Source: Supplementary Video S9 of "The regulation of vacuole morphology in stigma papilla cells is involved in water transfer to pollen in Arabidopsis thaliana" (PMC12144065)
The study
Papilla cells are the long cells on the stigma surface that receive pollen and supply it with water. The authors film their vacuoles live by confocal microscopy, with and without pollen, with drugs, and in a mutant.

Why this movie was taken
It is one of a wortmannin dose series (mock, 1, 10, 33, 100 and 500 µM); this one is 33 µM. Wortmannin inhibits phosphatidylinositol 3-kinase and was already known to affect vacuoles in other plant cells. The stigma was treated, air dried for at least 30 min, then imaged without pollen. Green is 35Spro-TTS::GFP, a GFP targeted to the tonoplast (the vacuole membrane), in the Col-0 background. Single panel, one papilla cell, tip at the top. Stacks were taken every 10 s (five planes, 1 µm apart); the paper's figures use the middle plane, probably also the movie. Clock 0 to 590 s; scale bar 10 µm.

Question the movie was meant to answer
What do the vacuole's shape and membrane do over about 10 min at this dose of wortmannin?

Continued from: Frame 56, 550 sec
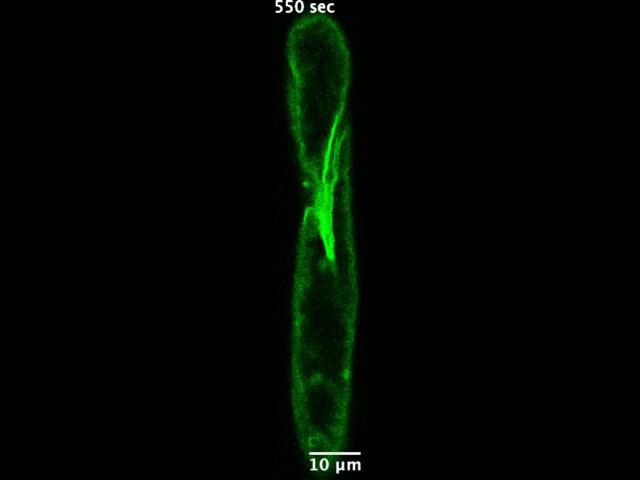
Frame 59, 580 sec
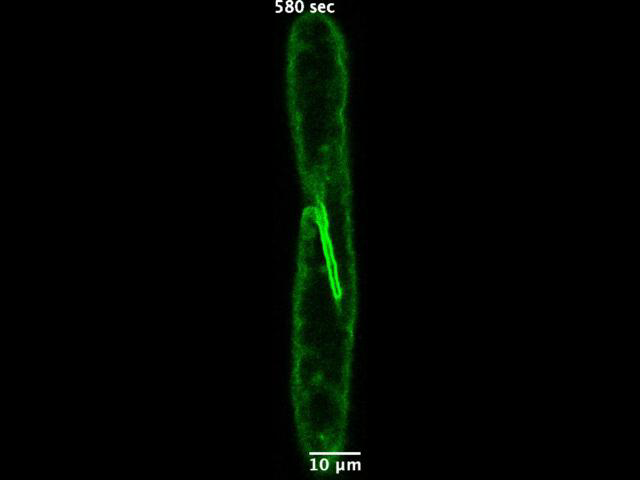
The tonoplast fold reaches toward the base again, so the recoil I described was only a pause in its remodelling. At first the fold is interrupted in this plane: by 560 s its dense part ends nearer the tip than before, while an isolated intense segment lies about 5 µm beyond, its end about 7 µm past the earlier one. At 570 s a faint outlying piece ends about 4 µm farther still. By 580 s the fold is continuous, with its end about 3 µm back. A wavy sheet weaving through the plane probably explains the gaps, so these distances may not be true growth.

The dense core meanwhile thins and opens, first into a narrow loop at 570 s, then into two parallel lines about 1 µm apart and 20 µm long, closed by a hairpin. This fits a finger or sheet of cytoplasm, lined by tonoplast and drawn along actin by myosin; a flattened vacuole would look similar. Each line outshines the flank tonoplast, so either may hold stacked membrane. One line curves into the flank tonoplast at a rounded shoulder, strong evidence that the fold is continuous with the vacuole membrane.

Nearer the tip, the two leaves thin, crumple into a hook by 570 s, and disappear from this plane by 580 s. The distal and basal lumens now appear joined beside the fold, through retraction, fusion or tilting of the sheet. The faint basal body stays put.

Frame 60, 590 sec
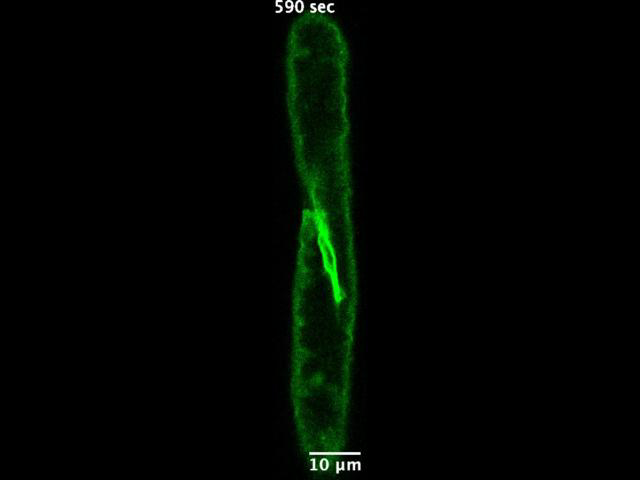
The tonoplast fold is holding its place while its membranes shift against each other. Its basal end moves less than about 1 µm, so the extension has paused. The two lines press together near that end, where the hairpin becomes a solid, knobbed rod, and bow apart in mid-fold to almost 2 µm. Cytoplasm squeezed along a flexible, tonoplast-lined finger could do this, though a twisting sheet or a flattened vacuole would look similar. At its tipward end the fold still runs into the flank tonoplast, and the rounded shoulder there becomes a flatter, grainy shelf, probably membrane cut obliquely. The distal and basal lumens stay open to each other beside the fold, and the faint basal body barely moves.

Over 10 min at 33 µM wortmannin, the vacuole keeps folding, partitioning and reopening, in bursts between quieter spells. The drug has not abolished this motility, but without the mock cell this movie cannot show whether it altered it.

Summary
The papilla's tonoplast, marked by TTS::GFP, encloses a large water store and can fold around cytoplasm that crosses it. Actin and myosin probably pull this cytoplasm, though neither is labelled. At 0 s the distal vacuole was open, and membranes subdivided the base around an intense mass. Until about 140 s that mass unfolded into loops and rods, while rings and clusters moved tipward, some near 1 µm/s. From about 150 to 380 s the vacuole simplified in this plane to one open space with a few slowly wandering round bodies. From about 390 s a long axial fold grew from the base, spread into a sheet by 430–450 s, and gathered into a dense mid-cell core that divided the vacuole by 480–500 s. The core drew out into a partition reaching the flank at 510 s, whose basal end was free by 530 s. At 590 s a paired-membrane fold remained, with the lumens open beside it.

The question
This movie answers the question partly. At 33 µM wortmannin the vacuole does not settle into one static shape. Its membrane repeatedly folds, forms rings and partitions, and opens again: a basal mass at 0 s, ring clusters at 140 s, a sheet at 430 s, a dividing core at 480 s and a residual fold at 590 s. The series' mock cell behaves much alike, with dense masses, oblique partitions and paired-membrane folds that come and go, so these are not by themselves drug effects. Frame-to-frame change inside the cell, relative to its brightness, is 0.35 here, against 0.42 in the mock cell, 0.34 at 10 µM, 0.51 at 100 µM and only 0.19 at 500 µM. Motility at 33 µM is therefore near the mock level, while it is much lower in the 500 µM cell. With one cell per dose examined and no pre-treatment view, a modest change cannot be excluded. In Arabidopsis hypocotyls, 33 µM left plastid movement unchanged within minutes but it seemed reduced after 90 min (PMC5181587). With one thin plane every 10 s, fusion, division and membrane loss cannot be separated from tilting or movement out of focus.

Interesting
First, remodelling comes in bursts around a quieter spell (about 230–380 s). The mock cell also has a quieter spell between bursts, so the pattern need not come from the drug. Cytoplasmic pulling may switch on and off; I am moderately sure of the pattern, but not its cause. Longer movies with labelled actin, plus actin or myosin inhibitors, would test this.

Second, intense masses resolve into loops and parallel lines (90–140, 530–590 s), so they may be folded tonoplast held as a reserve. I am fairly confident of the folding, less of storage. Faster full-depth imaging, measuring total membrane area, and electron microscopy could test it. A lumen dye with photobleaching would show whether the partitions truly separate compartments.

Third, well-focused ring rims are often about twice as intense as the flank tonoplast, as expected of doubled membrane, yet some rings stand clear of it and wander (130–220, 430–450 s). Known bulbs are 1–10 µm, multilayered and joined to the tonoplast, though sticking between GFP tags may promote them (PMC4411111). Hidden stalks would reconcile these, but free spheres remain possible. Round bodies are also commoner here and at 100 µM (about 1.7 and 2.8 per frame) than in the mock cell (0.4), a possible drug effect that single cells cannot establish. Three-dimensional imaging of many cells per dose, with lumen and cytosol markers and photobleaching of single rings, would test both points.

